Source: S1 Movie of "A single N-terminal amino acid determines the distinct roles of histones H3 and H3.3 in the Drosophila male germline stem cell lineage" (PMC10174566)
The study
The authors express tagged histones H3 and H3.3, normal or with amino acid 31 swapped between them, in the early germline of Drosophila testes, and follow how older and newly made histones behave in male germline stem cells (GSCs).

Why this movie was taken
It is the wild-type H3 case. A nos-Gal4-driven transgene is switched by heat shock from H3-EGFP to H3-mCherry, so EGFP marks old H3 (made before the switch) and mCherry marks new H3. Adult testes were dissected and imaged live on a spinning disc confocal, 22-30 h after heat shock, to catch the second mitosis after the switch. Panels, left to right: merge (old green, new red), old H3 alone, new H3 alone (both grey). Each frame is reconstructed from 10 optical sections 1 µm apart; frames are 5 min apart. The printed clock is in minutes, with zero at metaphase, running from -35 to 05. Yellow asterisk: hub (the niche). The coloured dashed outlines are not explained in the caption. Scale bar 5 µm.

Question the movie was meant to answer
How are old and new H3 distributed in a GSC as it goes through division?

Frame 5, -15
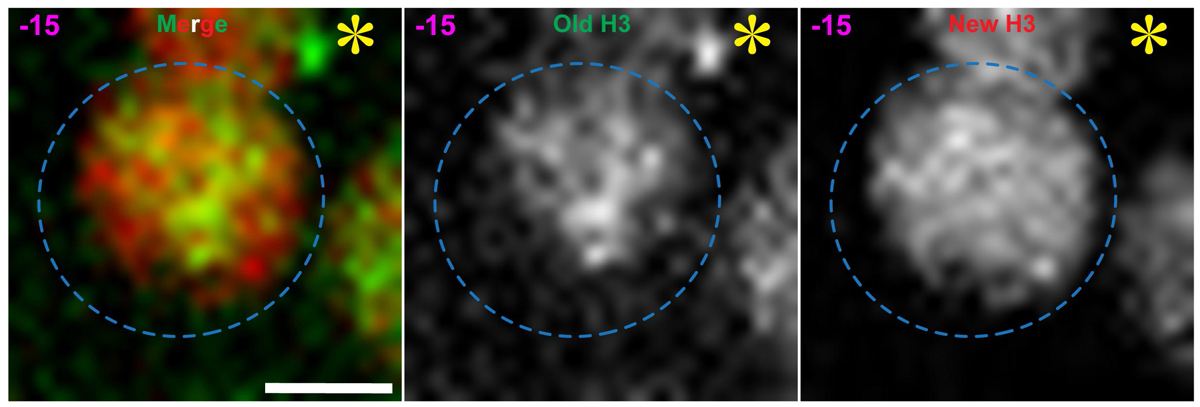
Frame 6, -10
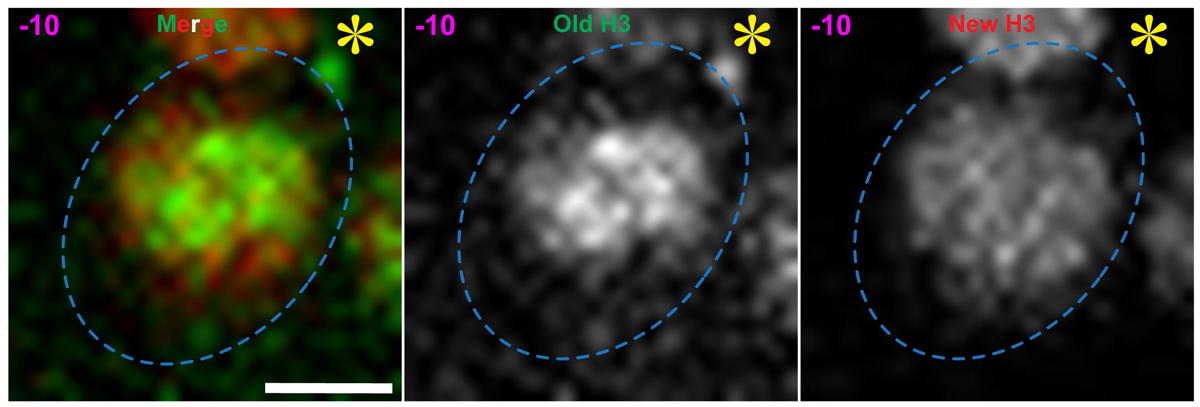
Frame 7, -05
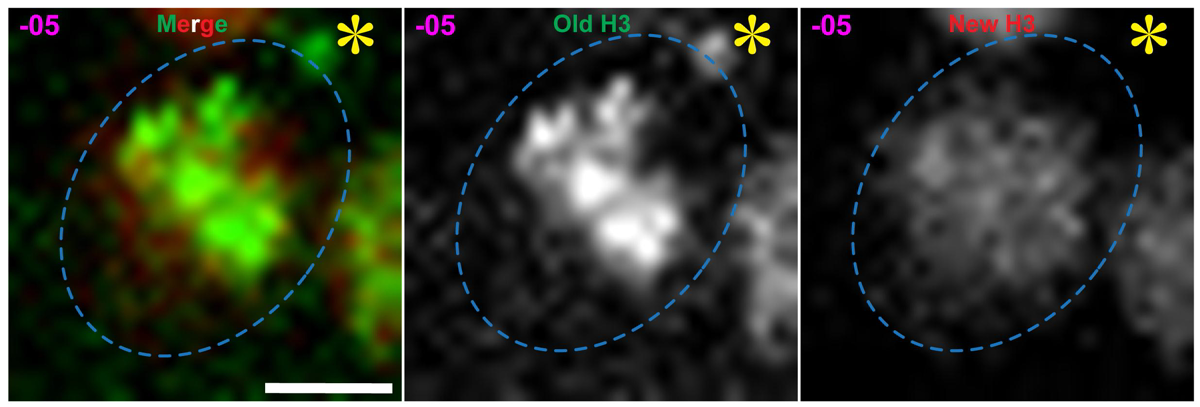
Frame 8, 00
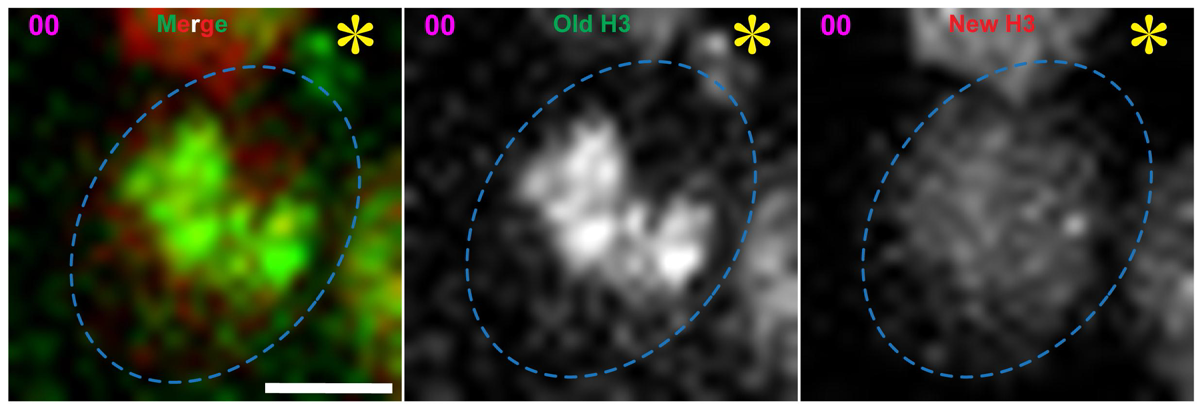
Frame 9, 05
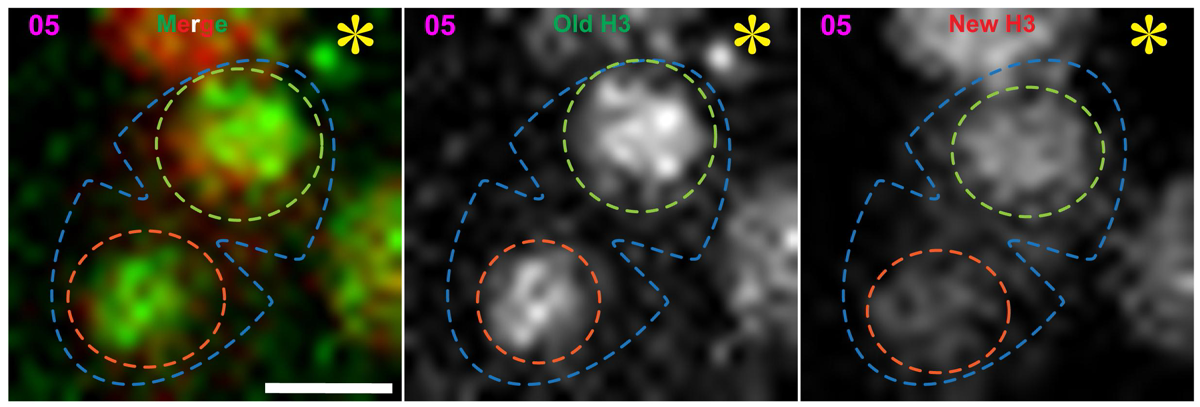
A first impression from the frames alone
New H3 does not outline the mitotic chromosomes and stays as a bounded cloud about the size of the old nucleus. Seen: from -10 to 00 old H3 shrinks into thick chromosome masses, while new H3 stays diffuse, shows almost no enrichment over those masses, and does not spread through the whole outlined cell. Known: nucleosomal H3 should follow chromosomes, a free protein should spread after envelope breakdown, and Drosophila mitosis keeps a membranous spindle envelope. Inference: either a large part of new H3 in this cell is unincorporated and held in a spindle-envelope or spindle-matrix compartment, or new-H3-rich chromatin is still loose at metaphase. Delayed condensation alone does not easily explain a cloud that persists at metaphase. The bounded edge has received less attention than the old/new split itself.

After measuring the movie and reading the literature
New histone stays a haze around dividing chromosomes
In the one wild-type stem cell filmed here, much of the newly made histone H3 stays in a soft haze about the size of the old nucleus while old H3 gathers into chromosomes; the same lab had already reported this kind of difference and suggested that some of the haze is histone not attached to DNA, which this movie cannot test.

This rests on one wild-type H3 stem cell (1 of 1), and the tests that would settle the cause, a DNA dye, an envelope marker and FRAP, are not in the data.

As the cell enters division, old H3 gathers into thick chromosome masses and new H3 does not visibly follow. New H3 keeps a half-maximum diameter of 7-8 um from -15 to metaphase; old H3 is 5.6-6.0 um. At matched radius chromosomes hold 3.9 times more old H3 than their surroundings but 1.2 times more new H3. The core observation is real for this cell. Two parts are overstated. At metaphase a weak chromosome-shaped new-H3 signal exceeds the null (0.43 vs 0.14), although bleed-through is not excluded; at -10 and -05 it does not. And the cloud is soft-edged: a faint skirt grows towards the drawn outline.

Several measurements cut against simple escape of soluble histone. The core halves in brightness but stops fading after -05, the mean signal further out is not monotonic, a neighbour dims at the first step, and old H3 brightens meanwhile, so intensity is not conserved in this display.

In S2-S5 new histone marks metaphase chromosomes by eye in 4 of 4 movies, clearly by measurement in 2 and marginally in 2. These are other cell types or histones, not repeats. S5, and weakly S4, show a haze of old histone instead, which suggests, without proving, that tagged histone can be free in mitosis in these lines.

My best reading, about 60% likely, is a mixture of non-chromosomal new H3 and a smaller chromosome-bound fraction, possibly including looser chromatin. Firm confinement is not shown: a nuclear-shaped profile fits better at -05, but at metaphase it and a cell-filling shape fit almost equally.

The source paper passages I read do not discuss this haze. Fig 4A and S2 Fig show broader new H3 in fixed cells, and the reviewer response argues washes remove free histone from fixed samples. S3 Fig was left unopened. The nearest paper, PMC9134767, already reports that new H3 covers more area than old in M-phase GSCs, 4.46-fold live and 2.64-fold fixed, and suggests non-chromosomal new histone explains the excess. My cell gives only 1.68 with another threshold. What remains new is the cloud's edge behaviour in one cell, too little to support a confinement claim.

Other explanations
(a) Loosely condensed new-H3-rich chromatin alone (about 20%). For: published clearance-buffer, DNA-dye and tag-swap controls. Against: dimming and outer skirt, both with the caveats above. The decisive test, a DNA label in the haze, cannot be run.
(b) Firm confinement by a spindle envelope or matrix as main cause (about 10%). For: a nuclear-shaped template fits better than a cell-fill shape at -05 (R2 0.80 vs 0.70); at 00 the two are nearly equal (chromosome+cell 0.608, chromosome+nucleus 0.601; all three 0.654); in S5 the old-histone haze needs no nuclear term (0.646 vs 0.411 with nucleus only). Against: the nuclear share falls 0.71 to 0.39 and the cell-fill share rises 0.14 to 0.41 from -05 to 00. The fit is descriptive, on a projection, and the S5 comparison changes both histone and tag.
(c) Focus, scaling, noise filtering or bleed-through (about 10%). For: neighbour dimming, unknown projection, non-conserved brightness. Against: the red channel shows metaphase chromosomes in S2-S5 by eye, though marginally by measure in two.

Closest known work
PMC9134767 (Dev Cell 2022, same lab; opened by passages) is nearest: same cell type and dual-colour H3; new H3 occupies a larger area than old H3 in M-phase GSCs (2.64 fixed, 4.46 live; SG 1.35, 1.32), with clearance buffer, DNA dye, tag swap, and the explicit suggestion of non-chromosomal new histone in live cells. Left as new: only the shape and time course of the cloud's outer edge (soft, skirt by metaphase), in one cell.
PMC9640340 (STAR Protocols 2022; opened by passages): the area-ratio method with a metaphase GSC example; no discussion of free histone in the passages read.
PMC12993947 (opened) and PMC12993950 (keyword search only, no match): dispute about asymmetric inheritance, not this point. PMC12595462 not in the open collection.
PMC6261614 (abstract only): cell-cycle proteins co-localise with the Drosophila spindle matrix; precedent for retention, not histone. PMC10058107 (abstract only): NASP keeps soluble H3-H4 reservoirs in fly embryos.

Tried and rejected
Raw chromosome-vs-cloud means (84 vs 68 at 00) rejected because the cloud is brighter centrally; replaced by radius-matched ratios and a rotation null. Positive control: new histone at metaphase in S2-S5 gives ratios 1.5-1.9, but pre-mitotic ratios in those movies already range 0.95-1.46, so the contrast with 1.20 here is modest; old H3 here gives 3.9. Ellipse-normalised profiles could mislead since the drawn outline changes; repeated in microns. Summed intensity (5.4, 3.7, 2.9, 3.2 e6 at -15, -10, -05, 00) not used as mass balance because projection type is unknown. Top neighbour (16-146 grey levels) rejected as a bleaching control since it moves through the box. First profile script printed nothing and was rewritten.

